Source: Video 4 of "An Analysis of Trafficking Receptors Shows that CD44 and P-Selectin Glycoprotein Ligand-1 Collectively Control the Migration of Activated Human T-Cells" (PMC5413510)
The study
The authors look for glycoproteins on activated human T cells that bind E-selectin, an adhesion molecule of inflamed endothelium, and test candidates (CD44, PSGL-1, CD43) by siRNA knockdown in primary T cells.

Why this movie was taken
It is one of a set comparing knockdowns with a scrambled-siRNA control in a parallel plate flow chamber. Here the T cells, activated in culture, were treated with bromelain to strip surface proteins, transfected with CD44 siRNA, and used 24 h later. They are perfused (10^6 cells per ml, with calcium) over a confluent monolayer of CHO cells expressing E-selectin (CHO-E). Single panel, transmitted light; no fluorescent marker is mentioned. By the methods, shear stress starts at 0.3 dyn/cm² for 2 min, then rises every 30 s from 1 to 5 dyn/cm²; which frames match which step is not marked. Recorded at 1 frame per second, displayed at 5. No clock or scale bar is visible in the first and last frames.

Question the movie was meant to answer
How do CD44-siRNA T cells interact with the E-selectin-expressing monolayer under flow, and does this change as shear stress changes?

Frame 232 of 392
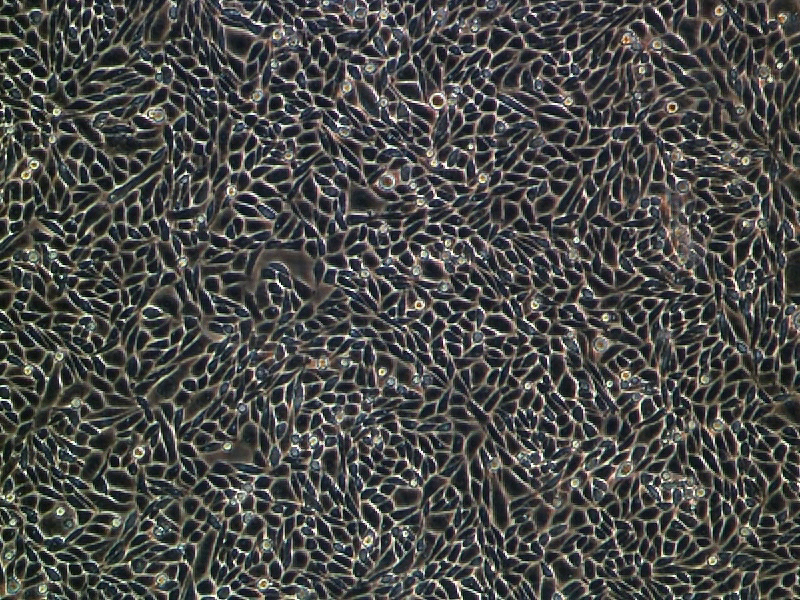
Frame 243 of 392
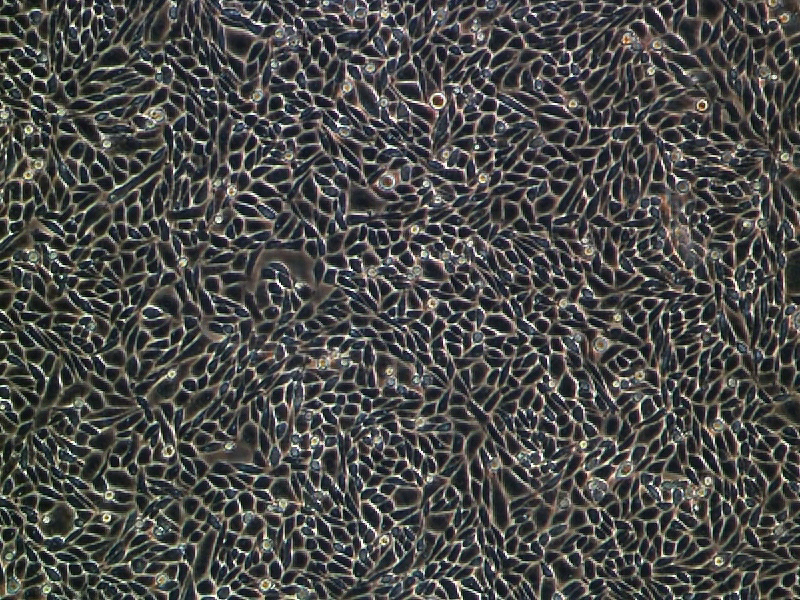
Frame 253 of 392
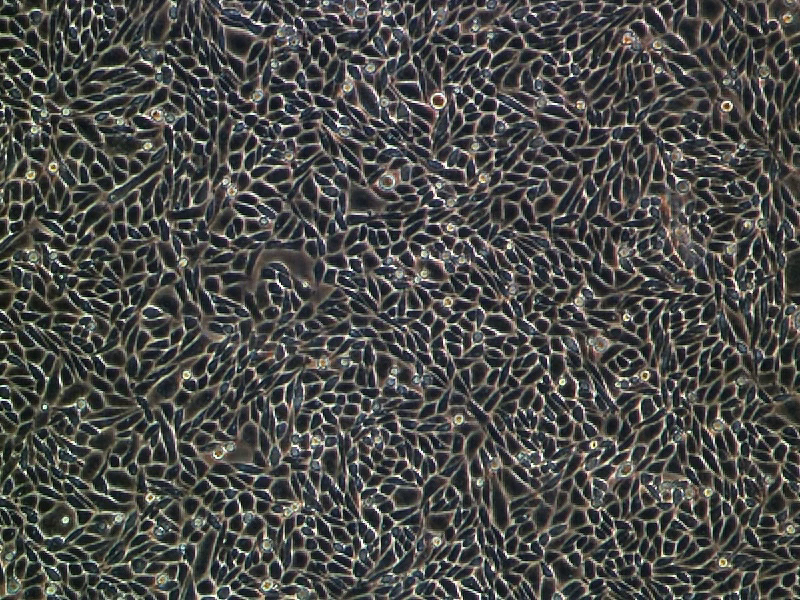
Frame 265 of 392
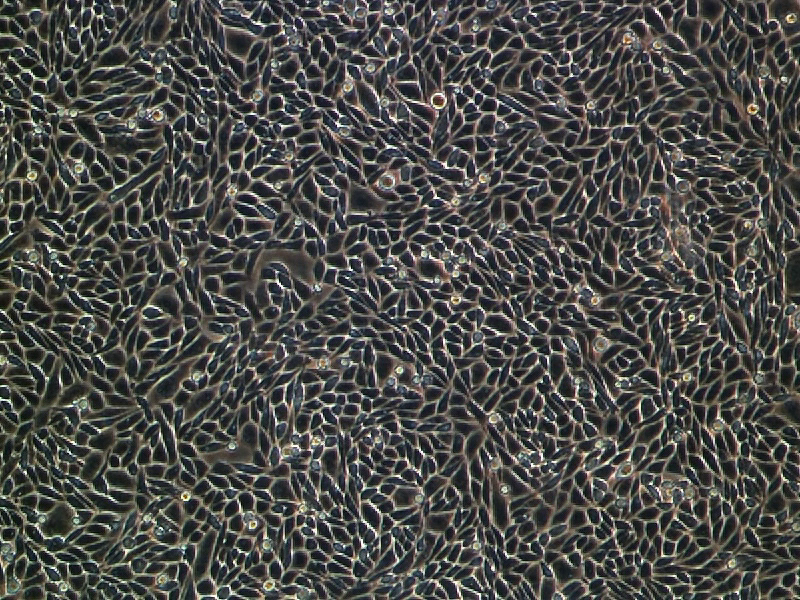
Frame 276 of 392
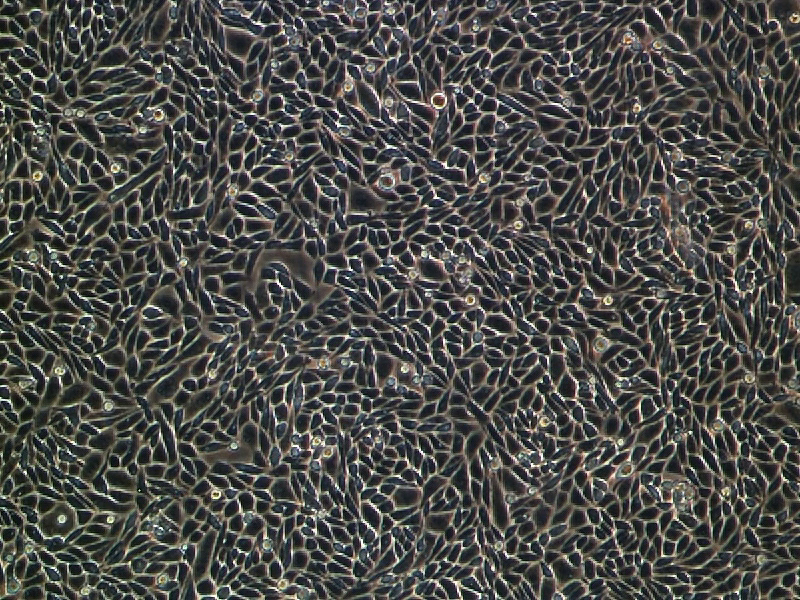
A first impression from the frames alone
Two T cells, about 67 s apart, seem to slip forward over the same stretch of the CHO-E sheet. Seen in sampled frames: a leading T cell creeps through frame 224, then advances about three of its diameters by frame 232. A second T cell following almost the same lane creeps to nearly the same place by frame 291, then advances about three diameters by frame 299. Past that place both stay fast for a few diameters and then slow. Neither jump falls at a proposed shear step (about 212, 242, 272, 302). Inference: the substrate, rather than the cell or the flow, may set where bonds fail, for instance a CHO cell with little E-selectin, a dip or a ridge. The notes list E-selectin patchiness as one possibility; two cells repeating a speed profile at one site would favour it. Only two cells are compared and identity is inferred between sampled frames, so chance is still possible.

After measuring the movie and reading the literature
Different T cells slip at the same spots
T cells rolling at different times along the same lane of a living E-selectin cell sheet tend to slow down and slip at the same places, so something fixed in the sheet sets part of their stop-and-go motion, although what that is was not imaged.

What cannot be tested comes first: neither E-selectin nor surface height was imaged, so these movies cannot say why a place is slippery.

Rolling T cells stop and start, usually put down to random bond failure or to patches on the rolling cell. The first reader saw two T cells slip over the same stretch of the CHO-E sheet and suggested that the sheet sets the place. The event is real. Cell A creeps to 502.8 px and moves 21 px in two seconds (frames 225-227). Cell B, 4 px to the side, reaches 502.9 px and moves 24 px in three (frames 296-299). Each is the largest three-second advance of that cell's track. Average speed does not rise at either time. But a later follower did not jump there, and the two whole profiles match no better in register than at a 16 px shift. This pair alone proves little.

The population does better. Among cells sharing a lane but passing more than 15 s apart, 221 of 273 pairs in five movies have positively correlated dwell profiles, against 41-46% after shifting. Correlations are 0.36 here, and 0.39, 0.30 and 0.35 with control, PSGL-1 and CD43 siRNA; intervals that resample whole tracks exclude zero. Double knockdown (0.23, 22 pairs) does not exclude it. The pair's largest slip starts within 6 px in 101 of 273 pairs, where about 57 are expected, so most pairs do not share it: the sheet biases slipping and does not dictate it.

The match disappears within about a T-cell diameter along the flow and in lanes 16-30 px away, between movies, and in simulated site-blind cells (0.06-0.07). It survives removing A and B and removing every place with another cell nearby (0.31-0.41). It usually persists beyond 120 s (about 0.3), but falls to 0.10 in Video 5. Later cells are not consistently slower, which gives no support for deposits but does not exclude them, since shear rises too.

The monolayer image predicts dwell hardly at all (at most 0.07), while other T cells' tracks predict 0.33-0.44. Uneven E-selectin is my preferred but untested reading (0.5), with fine relief next (0.35).

The source paper counts rolling cells per shear step; I found no positional map in the passages read, Figure 4 or Data Sheet 1. The nearest opened paper, PMC5349612, shows patches on the rolling cell over a uniform coating. What remains new is a pattern tied to a live sheet and shared by different cells. That substrate receptors govern rolling is known, so I call this a new case of a known kind.

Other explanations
- Centroid pulled by bright junctions: site-blind synthetic cells give r 0.06-0.07, localisation error is 0.73 px, and jumps are 21-24 px. Under 5%.
- Chance for A and B alone: about 25%, since 101 of 273 pairs share their largest advance by a 6 px criterion and about 57 would by chance. Chance does not explain the population result in four movies.
- Flow step or pulse: no population speed rise at either jump, and paired passages are more than 15 s apart. Under 3% for the shared sites.
- Bumping into other T cells or static ones: excluding static neighbours leaves r 0.36, 0.40, 0.31, 0.31; excluding any neighbour 0.31-0.41. Permanent objects absorbed into the background are not fully excluded. About 5%.
- Deposits or wear from earlier cells: the later cell is not consistently slower. Later-minus-earlier log dwell is -0.17 (se 0.07) main, -0.06, 0.11, 0.05, 0.01 elsewhere, confounded by rising shear. Not excluded; about 10%.
- Patchy T-cell surface (PMC5349612): cannot align different cells to sheet sites, but may explain much of the unshared variation.
- Surface relief or nuclei: image features and patch models fail, but phase contrast is a poor height measure. About 35%.

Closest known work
- PMC5349612 (opened by passages), the nearest: HL-60 cells on a uniform P-selectin coating, where speed variation has a large contribution from patches on the rolling cell. Same: systematic, not purely random, stop-and-go. Differs: the pattern is on the cell and the substrate is uniform. Left as new here: a pattern in register with the substrate, shared by different cells on a live sheet.
- PMC7548125 (opened by passages): endothelial selectins form small apical clusters, and CD44-spectrin is needed for rolling. Same: a possible carrier. Differs: no speed-against-position map in the passages read; clusters of about 5 selectins are much finer than the grain here.
- PMC8280113 (opened by passages): higher E-selectin density lowers average KG1a rolling speed on coated glass. Same: density sets speed. Differs: coated surface, averages.
- PMC3110418 (not opened, abstract opening only): rolling paths on man-made receptor patterns.
- Untested memory leads: Goetz 1994 and Damiano 1996 on rolling-velocity variation may already discuss site-linked speed.

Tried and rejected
- First linking limit (14 px/s) broke B's track at its jump; 24 px/s kept it.
- Local brightness and contrast against dwell: absolute r up to 0.08. Ridge and random-forest patch models: 0.02-0.07.
- 16 px bins: too few pairs for a firm test (3 in Video 8).
- Pair-resampled intervals were too narrow because pairs share tracks; replaced by track-resampled ones, which removed Video 6 as a repeat.
- Jump coincidence within 5 px in the main movie is 32% at lag 0, but still 22-25% at 24 px shifts: enriched, not exclusive.
- All 10 searches found no site-registered speed map repeated by successive cells; they cover open abstracts only.
- Cannot be run here: E-selectin stain, surface height, same-field replay at constant shear.

